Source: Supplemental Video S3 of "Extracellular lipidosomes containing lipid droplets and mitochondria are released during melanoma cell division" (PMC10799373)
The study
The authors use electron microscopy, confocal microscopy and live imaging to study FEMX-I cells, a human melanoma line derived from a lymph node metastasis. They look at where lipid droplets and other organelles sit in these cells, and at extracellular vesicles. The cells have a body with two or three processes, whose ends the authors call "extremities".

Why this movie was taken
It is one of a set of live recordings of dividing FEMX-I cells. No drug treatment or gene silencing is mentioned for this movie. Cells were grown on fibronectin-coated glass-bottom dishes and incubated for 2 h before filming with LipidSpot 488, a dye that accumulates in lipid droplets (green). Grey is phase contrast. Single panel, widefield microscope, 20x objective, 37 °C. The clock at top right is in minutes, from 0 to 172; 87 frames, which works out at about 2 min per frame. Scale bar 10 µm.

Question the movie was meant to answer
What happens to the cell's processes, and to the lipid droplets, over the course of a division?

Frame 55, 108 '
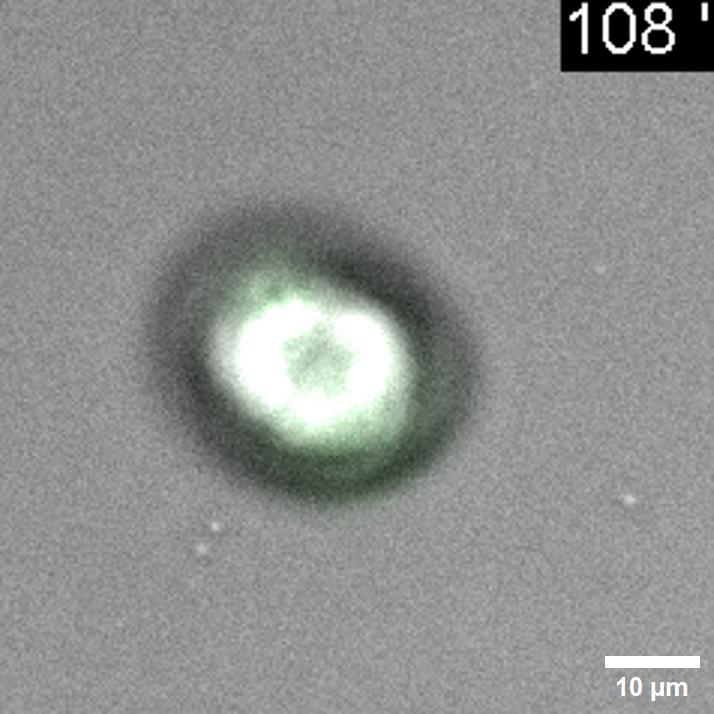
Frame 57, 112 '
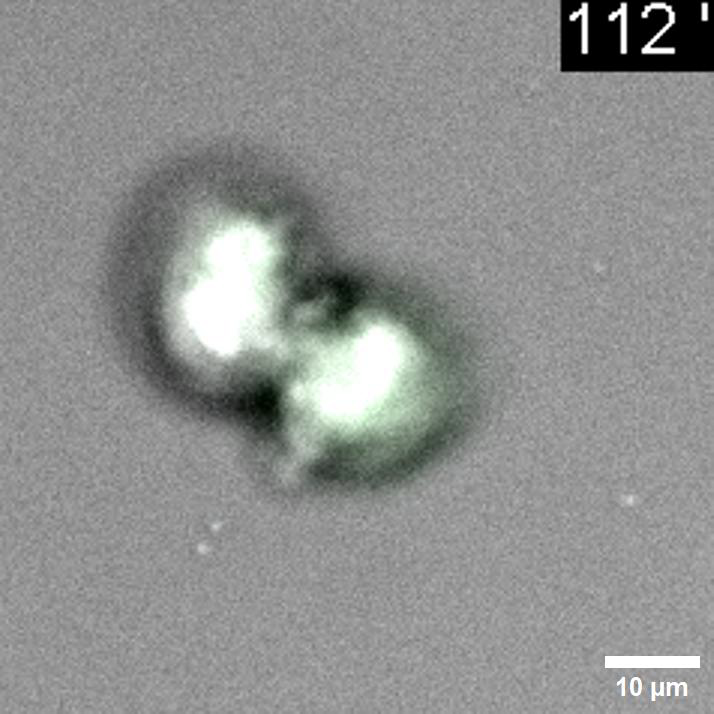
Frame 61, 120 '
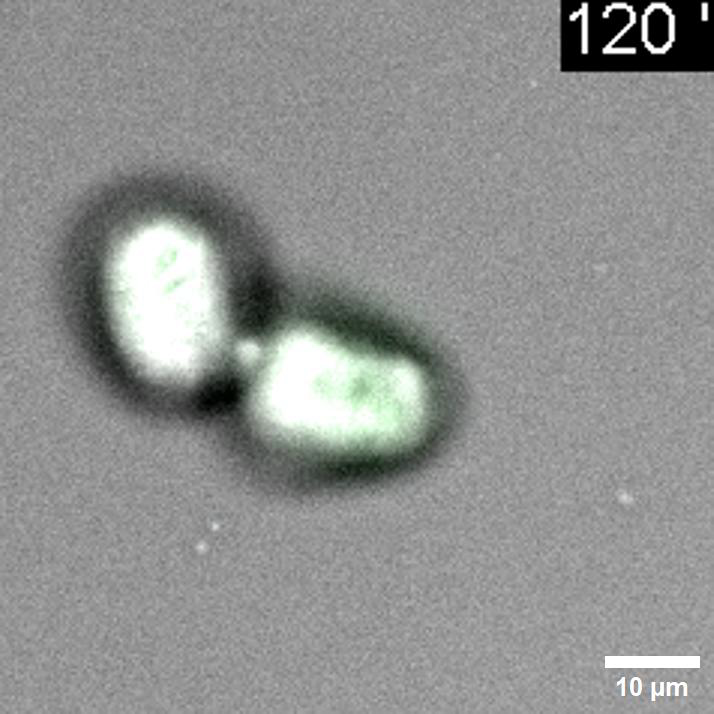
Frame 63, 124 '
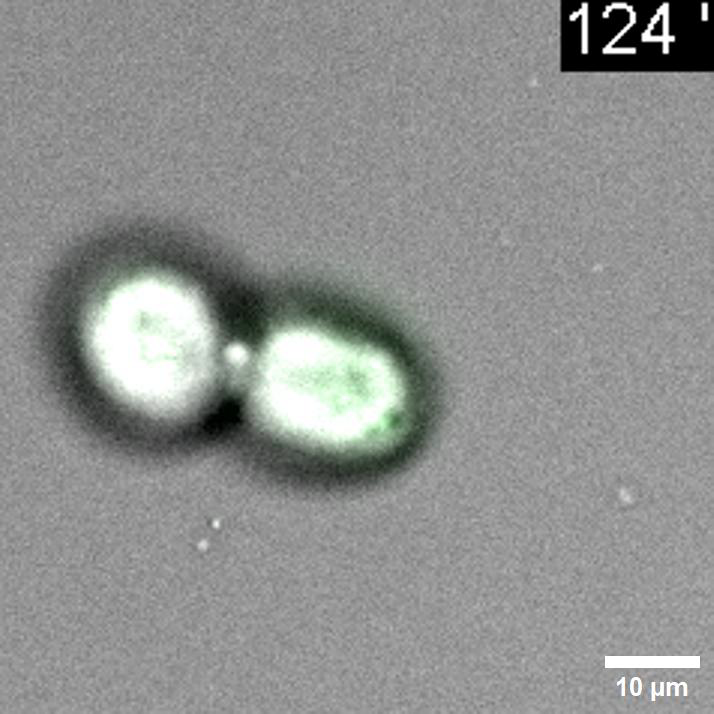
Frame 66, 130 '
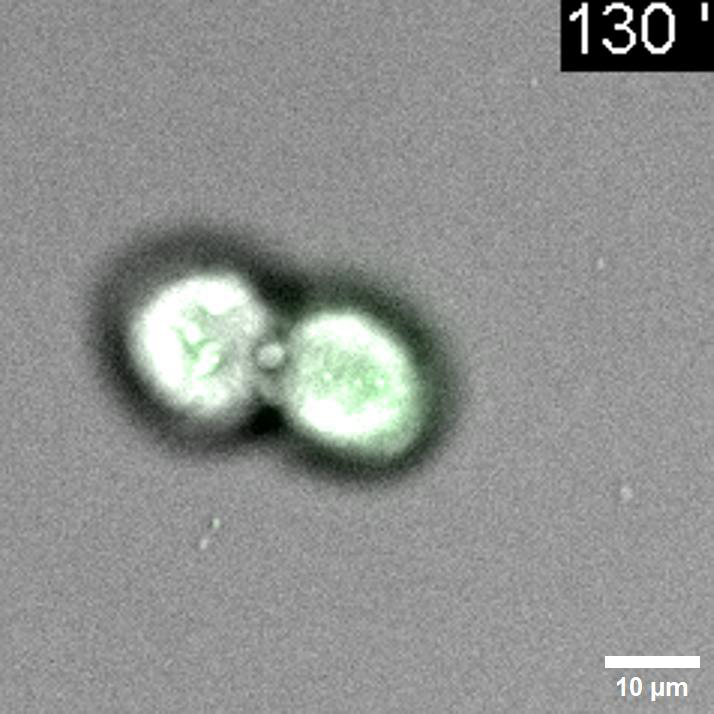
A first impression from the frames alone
Each daughter may inherit one extremity's droplet store. Seen: at 112 min the daughters separate roughly along the direction that joined the upper and large extremities; by eye from the contact sheets the offset is about 10-25 degrees. The daughter on the old large-extremity side carries the stronger LipidSpot signal, and the daughter on the upper-extremity side the weaker. Established: retraction fibres and adhesion geometry can orient spindles. Inference: the division axis may map the mother's polarity onto her daughters, making lipid inheritance unequal in a predictable way. The larger patch had shifted toward the equator before anaphase, which argues against a simple one-to-one mapping.

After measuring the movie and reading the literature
One division with unequal fat-droplet dye between sisters
In the one melanoma cell division that could be followed from start to finish with both arms pulled in, two patches of fat-droplet dye stayed apart through rounding, and the daughter on the side of the richer arm showed about twice the dye signal of its sister.

The test that would decide this, following marked droplets from one extremity into one daughter, cannot be run on these movies. Only one division (1 of 1 mother with two retained stores) shows unequal sisters, and the only other complete division, in S5, does not.

What is seen: a FEMX-I mother with droplet stores in three processes absorbs them, rounds and divides. The line between the upper and the large lower-right store lay at -46 to -42 degrees. At 110-120 min the daughters separated at -26 to -41 degrees, an offset of 1-20 degrees. Two patches stayed on opposite sides from 64 to 106 min. The larger drifted about 25 degrees away from the coming pole, partly as the reader feared, but did not reach the equator.

The large store carried 1.9-2.3 times the upper store's signal. The daughter on its side carried 1.9-2.8 times its sister's at 110-130 min. The video is merged and clipped, probably with a display floor removed, so I filled clipped pixels and added back hypothetical floors. The median was 2.2, falling to 1.6 with the harshest floor; the lowest single value was 1.39. The weaker daughter was not smaller in area. This is dye in one focal plane, not droplet number.

What is inferred: poorly mixed cytoplasm stays where each process was absorbed, and the furrow cuts between the patches. Against it, green becomes diffuse around furrowing, the patch ratio (2.3-3.8) matches the extremities only loosely, and chance alone gives such an axis about one time in five. In S5 the division axis follows the process axis (25-39 against about 34 degrees), but the sisters' signal ratio was 0.86-1.19. Its larger store had been shed, so this is a weak test, but it is not support. One rounding cell in S1 keeps polar patches, without a filmed division.

The axis part is ordinary: spindles point towards retracting edges (PMC4910015). The nearest published idea on inheritance is PMC7619237, where polarity reaches daughters when rounding is reduced. What remains new is one example with lipid-droplet dye in a fully rounded cell. The source paper reports only reabsorption; Fig. 4A shows this cell and both daughters without comment on sharing, and Fig. S3's legend concerns splitting of one process.

Verdict: observation confirmed in one cell; interpretation partly supported; no rule for these cells is shown.

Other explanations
1. Display or focus artefact (about 20-25%). Merged, clipped 8-bit video, a probable subtracted floor, one focal plane, and a broader halo on the weak daughter. Against: asymmetry survives clipping fill, added floors and unclipped pixels and lasts through 130-146 min when both daughters look similarly round. Not excluded: defocused light lost below the floor; LipidSpot haze is not droplet number.

2. Partial mixing plus chance (about 25%). Droplets partly mixed and one sister got more by chance. For: one cell; larger patch drifting; diffuse green by late furrowing. Against: two patches still distinct at 106 min.

3. Different dye or lipid turnover after birth (under 5%). Against: present at the first furrow frames, 110-112 min.

4. Unequal daughter size (under 5%). Against: the weaker daughter is equal or larger in area. Volume not measured.

5. Axis alignment by chance (about 20% for this cell alone). S5 also aligns, and published work predicts it.

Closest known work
Nearest opened: PMC7619237 (Interphase cell morphology defines the mode, symmetry, and outcome of mitosis; passages). Same: a polarised interphase cargo (VEGFR-2, Rab4 endosomes) split unequally by mother geometry. Differs: there it needs reduced rounding and goes with unequal daughter size, and rounding causes mixing; here the cell rounds fully and the richer daughter is not larger. It leaves open whether polarised distribution of other key organelles influences their partitioning. Left as new: one example with lipid-droplet dye in a fully rounded cell.

PMC10799373 (source, opened): same movie; reports resorption only.

PMC4910015 (passages opened): spindle directed towards retracting edges. Explains the axis; nothing new remains there.

PMC7521479 (search abstract only): spindles align with the interphase axis despite rounding.

PMC7614879 (search abstract only): oncogenic Ras severs retraction fibres and alters division orientation.

PMC12706016, PMC8836802 (search abstracts only): unequal mitochondria, lysosomes in neural divisions.

Four droplet-inheritance searches showed no mammalian lipid-droplet case; limited to open PMC titles and abstracts.

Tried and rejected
Larger patch AT the equator before anaphase: rejected, though it did drift that way (about 25-35 deg from the eventual pole).
Unequal daughter size as the cause: rejected on area.
Clipping alone as the cause: rejected.
S5 as a full refutation: rejected, because its retained upper-right store (5-27k) is tiny beside the body signal (about 550k). It is still a negative result, and shows that the measurement can return about 1.
S4 has no division in the recording. S1's opening pair and S2's pair lack the mother's interphase state. S6 daughters are washed out in phase.
Phase-core axis before furrowing: too round to give a spindle axis, so no metaphase claim.

